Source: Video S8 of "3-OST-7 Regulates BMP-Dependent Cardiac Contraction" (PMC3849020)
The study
The authors use morpholinos to knock down 3-OST-7, an enzyme that adds a rare 3-O-sulfate to heparan sulfate chains, in zebrafish embryos, and test its role in heart development and function.

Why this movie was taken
It is part of the tests of heart physiology. It shows one 3-OST-7 morphant at 48 hours post fertilization, injected with morpholino at the one-cell stage; a separate movie shows a control-morpholino embryo. The transgene Tg(cmlc2:gCaMP)s878 expresses a calcium sensor in heart muscle. The intact embryo was treated with 2,3-BDM to uncouple electrical activity from movement, so motion here is not a test of contraction. Single-plane widefield epifluorescence, 40x objective. Each pixel is normalised to its own minimum and maximum over the series: white/red is high (described as depolarization), blue/black low (repolarization). Single panel; the atrium is on top, slightly out of focus. Acquisition was 30 ms per frame; whether file frames match this one to one is not stated. No clock or scale bar.

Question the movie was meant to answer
Where, in what order and how does calcium activation change across the heart when 3-OST-7 is knocked down?

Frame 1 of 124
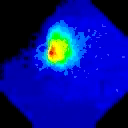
The heart of this 48 hpf embryo is a two-chambered muscle tube in which excitation normally begins at the atrial inflow, sweeps the atrium, slows sharply at the atrioventricular canal and then accelerates across the ventricle toward the outflow tract (wild-type maps with this same reporter line, PMC2430899). In each cardiomyocyte, L-type channels open and calcium enters; at this age that calcium current also carries the upstroke of the action potential (PMC4161048), and sarcoplasmic reticulum release amplifies it to some degree. The calcium would normally engage the myofilaments. BDM blocks that last step, so gCaMP can report the calcium transient with little movement. GCaMP lags voltage, so it tracks depolarization only indirectly. The morphant tests whether losing 3-OST-7, and so probably some 3-O-sulfated heparan sulfate around these cells, alters where calcium rises, in what order and how completely the chambers recover.

At this moment calcium is raised in one patch of the upper heart, strongest near one edge and grading outward, with only a faint halo beyond that edge. The heart is therefore caught with only part of its muscle active. The patch lies toward the atrial side, but one frame cannot settle whether it is atrium or the junction with the ventricle, nor whether calcium is rising or falling there. The wide quiet field is probably mostly surrounding tissue and scattered light rather than resting muscle. Its evenness suggests that the display is not strictly stretched to each pixel's own range, so high signal may mean more indicator or better focus as well as more calcium.

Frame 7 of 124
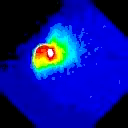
Excitation has now passed from the first-active chamber into its neighbour, so at least this beat is conducted across the junction. The diffuse upper patch is probably the out-of-focus atrium, already past its peak, since its upper and outer parts fall gradually. The sharper-edged chamber beside it, probably the ventricle, goes from faint to high calcium over the six steps and is still rising. Its upper part, next to the junction, leads and its lower part lags, which fits entry from the atrioventricular side and spread by gap-junctional current. The rise is gradual, but gCaMP's slow kinetics blur conduction with calcium release, so I would not read a velocity from it.

The spot between the chambers stays highest throughout. It could be canal muscle with sustained calcium, or overlapping light from both chambers.

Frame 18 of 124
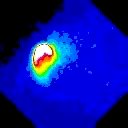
The ventricle is now held at high calcium while the atrium recovers, the staggered sequence expected of a conducted beat. The junctional spot and the upper ventricular muscle, separate peaks at first, join within a few frames. High calcium then extends more slowly toward the lower ventricle and nearly levels off, with the upper part still saturated. Sustained L-type entry during a ventricular plateau probably maintains it, along with slow calcium release from gCaMP. Repolarizing potassium current and calcium removal have yet to bring it down.

The atrial signal fades steadily, with no second rise, so no new atrial beat has begun. The spot stays at the display ceiling while the atrium dims, but the ventricle beside it is filling at the same time, so ventricular light could replace atrial light there. Overlap therefore remains possible alongside canal or ventricular-entrance muscle.

The lower ventricle reaches only an intermediate level and gets there a few frames after the upper wall. The low level may reflect weak signal or focus, but those would not delay it, so part of the lag is probably real activation time. In normal embryos of this age calcium also reaches the outflow end of the ventricle last (PMC2430899), so the lag alone is not evidence of a conduction defect.

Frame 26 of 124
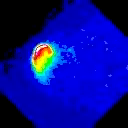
The ventricle is leaving its calcium plateau and starting to recover. Its highest-calcium zone shrinks only slightly at first, then contracts quickly over the last few frames to a rim along the upper, outer wall. The flank facing the atrium drops first and furthest. Repolarizing potassium current is probably closing L-type channels, while SERCA and sodium-calcium exchange clear cytosolic calcium; slow calcium release from gCaMP will stretch this decline.

The lower ventricle never reached the display maximum in this beat, which points to weaker signal or focus there, or to scaling that is not truly per pixel. Its timing is a separate matter. Measured against its own plateau, the atrium-facing flank begins to fall around frame 22, while the lower outer wall holds until about frame 25. A fixed brightness profile dimming together would fall everywhere at once, so the regions are probably not recovering in step.

The atrium has faded almost to background without firing again, so the ventricle is recovering before any new atrial beat appears.

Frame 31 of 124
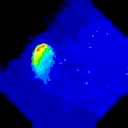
The ventricle keeps clearing calcium at a fairly steady pace, and its regions are not recovering in step. The outer wall falls from saturation to a thin, still-raised band, while the shoulder and flank facing the atrium drop much further. At the start that shoulder was at least as high as the lower outer wall; now it is lower. Fading out-of-focus atrial light over the shoulder could produce part of that reversal. The flank further down, beyond the atrial glow, is the cleaner evidence: it falls to half its plateau by about frame 27, whereas the lower outer wall takes until about frame 31. That favours a real regional difference in recovery.

The shoulder lies near the junctional spot that activated early, so muscle switched on first may also be switching off first. Shorter action potentials or faster calcium removal there are alternatives. GCaMP alone cannot separate these.

The last atrial trace disappears by the end of this interval with no new atrial rise, so this heart is moving toward diastole rather than being re-excited.

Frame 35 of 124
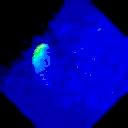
The ventricle is in the late part of its calcium recovery, with no sign of re-excitation. Calcium along the upper outer wall falls from upper-intermediate to low-intermediate, while the atrium-facing flank and lower tip sink almost to background. The fall is gradual across these frames, as expected if SERCA and sodium-calcium exchange are draining the cytosol while gCaMP slowly releases its calcium. The active area shrinks because dim muscle drops below the visible range, so its narrowing and ragged edge show neither contraction nor individual cells.

The upper outer wall still holds the most calcium, yet upper ventricular muscle was among the first to activate. This weakens my "first on, first off" suggestion. Longer action potentials or slower clearance there could explain it, but so could a larger starting signal decaying at the same rate.

The atrium remains quiet, so the pacemaker has not visibly launched another beat. The atrium of the control-morpholino embryo is also silent while its ventricle recovers, so the pause is not abnormal in itself.

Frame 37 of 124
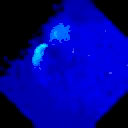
The atrium has fired again, starting a second beat while the ventricle is still finishing its recovery. Atrial calcium goes from background, through scattered points, to a broad, low-level patch in two frames. That is much faster than the ventricular decline, as expected when a pacemaker-triggered depolarization opens calcium channels across coupled cells. The patch is confined to the upper atrium, the end away from the junction, and the lower atrium is still at background. Normal embryos of this age also start each beat at the inflow end (PMC2430899), and the control-morpholino embryo starts at its upper atrium too. Poor focus and the display threshold could still hide the exact first site, so I would not place the pacemaker within the patch.

The ventricle keeps losing calcium, shrinking to its outer wall, and low signal still separates it from the atrium. This favours a fresh atrial impulse over spread back from the ventricle, and it has not yet visibly conducted onward. The control ventricle also still holds calcium when its atrium fires, so the overlap is not peculiar to the morphant; slow gCaMP unbinding may exaggerate it in both. If file frames are 30 ms apart, the atrial cycle lasts at least about a second.

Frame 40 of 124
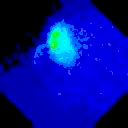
The second atrial beat is spreading and strengthening while the ventricle finishes clearing calcium from the first. Atrial gCaMP signal extends from the upper patch into its lower part within a step or two, then intensifies throughout. The upper atrium has already climbed steeply to about its plateau by the last frame, while the lower atrium is only starting its rise. A weak lower signal crossing the display threshold late would not rise on a different schedule, so depolarization is probably passing through gap junctions from the upper end and opening calcium channels in successive cells.

The highest calcium lies along the side toward the ventricle's outer wall, as two adjoining peaks. The lower one may be the start of the junctional spot seen in the first beat, but with the atrium out of focus I cannot assign it to canal muscle.

The ventricular outer wall dwindles to a faint, broken strip. Its upper end now meets the atrial signal, yet it keeps falling, so the new impulse has not visibly re-excited the ventricle. Normal atrioventricular delay would explain this, and block cannot yet be inferred.

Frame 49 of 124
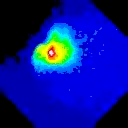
The second atrial beat has crossed into the ventricle, so conduction is one-to-one for both beats seen so far and my open question about block is answered. Atrial calcium keeps rising and its peak moves down toward the junction. The junctional spot climbs in two steps: first with the lower atrium to a little over half of the display range by frame 45, then again as the ventricle lights up, reaching its ceiling at about frame 49. That two-step rise is what overlapping atrial and ventricular light would give, though canal muscle activating between the two chambers would look much the same.

The ventricle's last calcium trace has disappeared before re-excitation. Its signal returns faintly beside the spot, then fills the upper shoulder quickly while the lower part lags, repeating the first beat's entry route. Ventricular onset trails atrial onset by about ten frames, roughly 0.3 s if frames are 30 ms apart, probably reflecting slow canal conduction blurred by gCaMP kinetics. The control-morpholino embryo shows the same delay of about ten frames, so this one is not visibly prolonged.

The upper atrium, active early, is already fading slightly while the lower atrium stays high, so atrial recovery appears to begin in activation order.

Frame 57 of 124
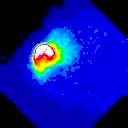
The second beat is now taking over the ventricle while the atrium recovers, so the first beat's staggered sequence repeats. Ventricular calcium rises steeply at first, then more slowly as the upper muscle saturates. This fits a burst of L-type calcium entry giving way to a plateau, although gCaMP and display saturation also flatten the curve.

The junctional spot peaks first and stays high. The upper outer wall then forms a second peak, and the two join along the curved upper margin while muscle below them lags. The spot becomes one end of this ventricular arch as atrial signal falls away. That does not separate canal from ventricular-entrance muscle, because canal cells at this age also have a plateau action potential (PMC2430899). The arch may partly be chamber wall seen edge-on, so it need not trace a conduction path.

The lower ventricle rises later but again stays below the upper wall, so both the gradient and the lag are reproducible between beats. Ventricular activations are about 45 frames apart, 1.35 s if frames are 30 ms. That is slow for this stage, but the control-morpholino embryo is slower still, at about 59 frames, so the preparation, including BDM, is a likelier cause than loss of 3-OST-7.

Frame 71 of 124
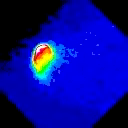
The ventricle holds its second calcium plateau for about ten frames, then begins to recover from the junctional side, as in the first beat. The saturated arch fills in slightly at first, probably through continued L-type entry and slow gCaMP kinetics. It then erodes from below and at its atrium-facing end. The junctional spot, first to peak, drops below saturation by the end, while the upper outer wall stays highest.

The lower outer wall creeps up during the plateau and ends little changed as the junctional end falls. Uniform dimming of a fixed brightness profile cannot produce that, so regional timing really differs. This partly revives "first on, first off" along the junction-to-lower-wall path, although fading atrial light may exaggerate the junctional drop and the upper outer wall still fits poorly.

The atrium has faded to scattered remnants without refiring. Ventricular recovery reaches a similar stage about 45 frames after the first beat, suggesting a regular rhythm.

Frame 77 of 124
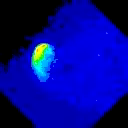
The ventricle is clearing its second calcium transient unevenly, and the first beat's regional pattern returns. The atrium-facing shoulder falls from high to low, while the upper outer wall drops only from saturation to upper-intermediate. The shoulder starts slightly above the lower outer wall and ends below it, as in the first beat, and the flank below the shoulder reaches half its plateau about five frames before the lower outer wall does. Earlier recovery on the atrium-facing side is therefore a repeatable property of this heart. The outer contour barely moves, which argues against residual motion.

Atrial signal was already near the display floor at the start, so its loss accounts for only about a fifth of the shoulder's drop. It could still supply the small margin by which the shoulder starts above the lower wall, so the flank's timing is better evidence than the change of rank. Earlier potassium-driven repolarization, or faster calcium removal by SERCA and sodium-calcium exchange, could cause the difference; gCaMP cannot separate them. The control-morpholino ventricle also recovers first on its atrium-facing side, so the pattern need not come from 3-OST-7 loss.

The last atrial remnants disappear without refiring. If the roughly 45-frame rhythm holds, the next atrial beat should begin within a few frames.

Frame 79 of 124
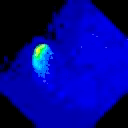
The ventricle continues to clear its second calcium transient, with no sign of re-excitation. Along the upper outer wall, gCaMP signal falls from upper-intermediate and leaves only a small peak. The atrium-facing shoulder and the lower tip sink close to background, so the last calcium is again concentrated in the upper outer wall, as it was late in the first beat. Continued uptake by SERCA and extrusion by sodium-calcium exchange, smoothed by slow gCaMP unbinding, would explain this gradual loss. Because the upper wall began higher, its persistence does not by itself show slower clearance.

The atrium has not visibly fired. Isolated points flicker in the surrounding tissue, but they change place between frames and do not build into a patch, so they are probably noise. Silence here still fits the roughly 45-frame rhythm, which places the next atrial onset around frames 81–82. The pacemaker is not yet late.

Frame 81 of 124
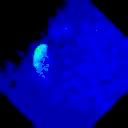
The ventricle is nearing the end of its second calcium recovery, and the atrium may be just starting a third beat. Along the upper outer wall, the gCaMP peak falls steadily from intermediate to low-intermediate, losing about half of what remained, while the already dim lower outer wall changes by only about a tenth, so the two converge. That is not one shared proportional rate, although the display is coarse this close to its floor. It does weaken the idea that upper-wall muscle removes calcium more slowly. The atrium-facing flank and lower tip break up as SERCA and sodium-calcium exchange probably bring the last dim muscle below the display threshold.

In the upper atrium, the background lifts slightly in the last frame, with one isolated point. The second atrial beat first appeared there, and the roughly 45-frame rhythm predicts onset now, so this could be early calcium entry. It is still no larger than background flicker; a real impulse should become a connected patch within a frame or two.

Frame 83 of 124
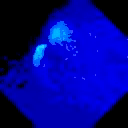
The atrium has fired its third beat on schedule, confirming that the faint lift in the last note was real calcium entry. One step later it is a small connected patch, and a step after that it is several times wider and stronger at its centre, while flickering points elsewhere stay isolated. Onset comes about 45 frames after the second atrial beat, so the pacemaker rhythm is regular over this cycle. That is roughly 1.35 s if frames are 30 ms.

The patch grows outward from where it first appeared, with scattered points extending toward the lower atrium. Gap-junctional spread would produce this, but so would a dome-shaped, out-of-focus signal rising everywhere and crossing the display threshold at its centre first. The site therefore still cannot be called the pacemaker.

The ventricle's outer wall keeps losing calcium, and low signal separates it from the atrium, so this impulse has not visibly conducted. The second beat's delay predicts ventricular onset near frames 91–93.

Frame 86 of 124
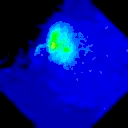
The third atrial impulse is travelling toward the ventricle, and calcium is climbing behind it as depolarization opens channels in successive coupled cells. The atrium's far edge hardly moves, while signal advances step by step into its lower part and inner side. The gCaMP peak also shifts down the side next to the ventricle's outer wall, and a second peak appears deeper in the lower atrium. A fixed dome rising everywhere would keep its peak in place, so this weakens the alternative in my last note and favours real spread, though still without locating the pacemaker. The deeper peak may lie on the route to the junctional spot, but poor focus prevents assigning it to canal muscle.

The ventricle is still clearing calcium, and its outer-wall strip shortens from the lower end. A thin bridge now joins it to the atrium, as in the second beat. The bridge does not brighten as the atrium does, and the strip beyond it keeps falling, so it is more likely the last ventricular calcium along the upper wall than blurred atrial light or a conducted response.

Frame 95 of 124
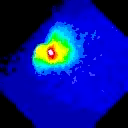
The third impulse has crossed into the ventricle, so all three beats seen conduct one-to-one. Calcium climbs along the lower atrium and concentrates at the junctional spot, which then stays put and reaches its maximum only once the ventricle is lighting up. Ventricular signal appears beside the spot around frame 92, inside the predicted window and about ten frames after atrial onset. Within one step it covers much of the upper chamber faintly, then the upper shoulder rises steeply while the lower part lags. Slow canal conduction followed by faster gap-junctional spread and L-type calcium entry would give this order. A stable delay argues against progressive conduction fatigue over these beats. A delay of about ten frames in the control-morpholino embryo argues against a large fixed slowing as well, though that compares one embryo with one.

The ventricular strip and its bridge vanish before re-excitation, even as the atrium brightens, so the ventricle does return close to baseline between beats.

The upper atrium is already fading while its lower part stays high, again recovering in activation order.

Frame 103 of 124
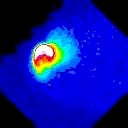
The third beat is now driving the ventricle into its calcium plateau while the atrium recovers, and the earlier sequence repeats. Ventricular gCaMP climbs steeply until about frame 100, then visibly slows as the upper muscle saturates. Fast L-type entry giving way to sustained plateau current would explain this, with gCaMP and the display also capping the rise.

The junctional spot peaks first, the upper outer wall becomes a second peak around frame 99, and by frame 100 they join as an arch that then thickens inward. The muscle between them is only a step or two behind and rises continuously, so the second peak is probably a thicker, edge-on wall rather than a separate site of activation. High calcium also extends toward the lower ventricle, further along the outer wall than on the atrium-facing side.

The upper atrium fades before the part beside the junction. The arch forms about 45 frames after the second beat's, so rhythm and ventricular activation order remain stable in this morphant.

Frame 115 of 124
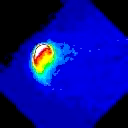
The ventricle completes its third calcium plateau and begins to recover from the junctional side, while the atrium empties without refiring. The saturated arch thickens slightly until about frame 107, then changes little until about frame 110. It then erodes quickly from its inner margin and atrium-facing end, and by frame 115 the junctional spot has fallen below saturation while the upper outer wall has not. Closing L-type channels, with SERCA and sodium-calcium exchange taking over, probably drive this turn.

The lower outer wall runs later: its raised zone creeps toward the tip until about frame 111, and by frame 115 it has only slipped back to roughly where it began, when the junctional end has already fallen well below its plateau. The same offset appeared in the second beat, which supports a real timing difference along the ventricle. Late activation toward the outflow end, as in normal embryos of this age (PMC2430899), would explain it.

Atrial calcium fades first in the upper part, leaving a remnant beside the junction. Ventricular recovery again comes about 45 frames after the previous beat's, so no beat-to-beat instability is visible in this morphant.

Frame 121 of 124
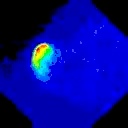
The whole ventricle is now clearing its third calcium transient, because the lower outer wall has turned clearly downward too. It had eased slightly from about frame 113 and falls quickly from about frame 117, when its raised zone retreats from the tip. It reaches half its plateau near frame 122, about five frames after the atrium-facing flank. This lag supports muscle near the entrance switching on and off first, although slower calcium removal lower down could add to it.

The atrium-facing shoulder falls fastest, starting close to the lower outer wall and ending below it, as in the earlier beats. Uneven recovery is therefore a stable property of this heart. The control-morpholino ventricle also clears first on its atrium-facing side, so the pattern itself is not a sign of 3-OST-7 loss. The upper outer wall leaves saturation by about frame 119 and still holds the most calcium, which its larger starting signal could explain.

The atrial remnant breaks into flickering points without refiring. The roughly 45-frame rhythm puts the next atrial onset near frame 127, after the movie ends, so this silence is not a missed beat.

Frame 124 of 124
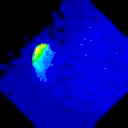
The ventricle is still clearing its third calcium transient when the movie ends, and every region is now falling together. Along the upper outer wall, gCaMP signal drops steadily from upper-intermediate to intermediate. The lower outer wall, which turned downward last, now falls from intermediate to low, so its delay was in starting recovery rather than an inability to clear calcium. The atrium-facing shoulder, already lowest, sinks toward background and loses its junctional end. SERCA and sodium-calcium exchange probably drive this decline, slowed in appearance by gCaMP unbinding.

The pattern closely matches the second beat 45 frames earlier, and the atrium stays silent, as expected before its next predicted impulse. Across three beats this morphant activates from atrium to junction to upper then lower ventricle, with one-to-one conduction and uneven but reproducible ventricular recovery. The control-morpholino embryo shows the same order, a similar atrioventricular delay and the same early recovery on the atrium-facing side, so this movie gives no clear sign of a conduction defect from losing 3-OST-7. One embryo of each kind cannot exclude a modest one, and gCaMP alone cannot show whether voltage or calcium handling sets the regional timing.

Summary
This heart works as two coupled muscle chambers: an atrial impulse crosses a slowly conducting junction, enters the ventricle and opens L-type channels, and gCaMP reports the resulting calcium rise. BDM was added to block the movement that would normally follow. The movie opens with atrial calcium already raised and captures three conducted beats. New atrial impulses appear near frames 36–37 and 81–82, at the upper end of the atrium, and spread to its lower part over about five frames. Ventricular calcium follows atrial onset by about ten frames, near frames 46–47 and 92. The cycle lasts 45 frames (1.35 s if frames are 30 ms).

In each beat the signal at the junction reaches its ceiling first, then upper ventricular muscle, while the lower ventricle trails by a few frames. The ventricle holds a plateau while the atrium empties, then recovers from the junctional side (near frames 26, 71 and 115). Repolarization, SERCA and sodium-calcium exchange probably drive this decline. The movie ends during the third recovery.

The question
Calcium activates atrium, then junction, then upper and lower ventricle (frames 1–18, 37–57, 83–103), one-to-one and with a stable delay. Both chambers complete a rise and fall. I see no block, re-entry or beat-to-beat instability. Normal 48 hpf hearts use the same route (PMC2430899).

The control-morpholino movie looks alike: it starts at the upper atrium, crosses with a delay of about ten frames, and clears calcium first on the ventricle's atrium-facing side. Its cycle is longer, about 59 frames, so the slow rate here is not evidence for the knockdown. The two movies are scaled differently and show one embryo each, so amplitudes cannot be compared and a modest change cannot be excluded.

In the paper's morphant movie without calcium imaging, the ventricle scarcely moves, whereas the control ventricle visibly beats. Taken with the calcium movie, that points to a fault downstream of electrical excitation, though reduced calcium amplitude remains possible.

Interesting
1. The ventricle recovers unevenly. The atrium-facing flank falls to half its plateau four or five frames before the lower outer wall in all three beats, and the control's atrium-facing side also leads. The pattern is fairly sure and probably normal; whether repolarization or calcium clearance sets it is not. Simultaneous voltage and calcium mapping would separate them.

2. The junctional spot reaches its ceiling early and stays high as the atrium fades (frames 7–18, 49–57). It rises in two steps, first with the atrium and then with the ventricle, so overlapping light from the two chambers could account for much of it. Canal muscle, which has its own plateau action potential (PMC2430899), is the alternative. Confidence is low. Light-sheet gCaMP imaging with a canal marker would decide.

3. One-to-one conduction may not hold in every morphant preparation. In the paper's explanted morphant heart stained with Fluo-4, the two chambers beat at different rates, about 13 frames per cycle in the atrium and 18 in the ventricle, whereas the control explant stays one-to-one. Removing the heart may have damaged the junction, or knockdown may leave conduction less robust. The different rates are clear in that one heart; the cause is not. Counting dissociated beats in many control and morphant hearts, intact and explanted, and pacing them at rising rates, would test it.

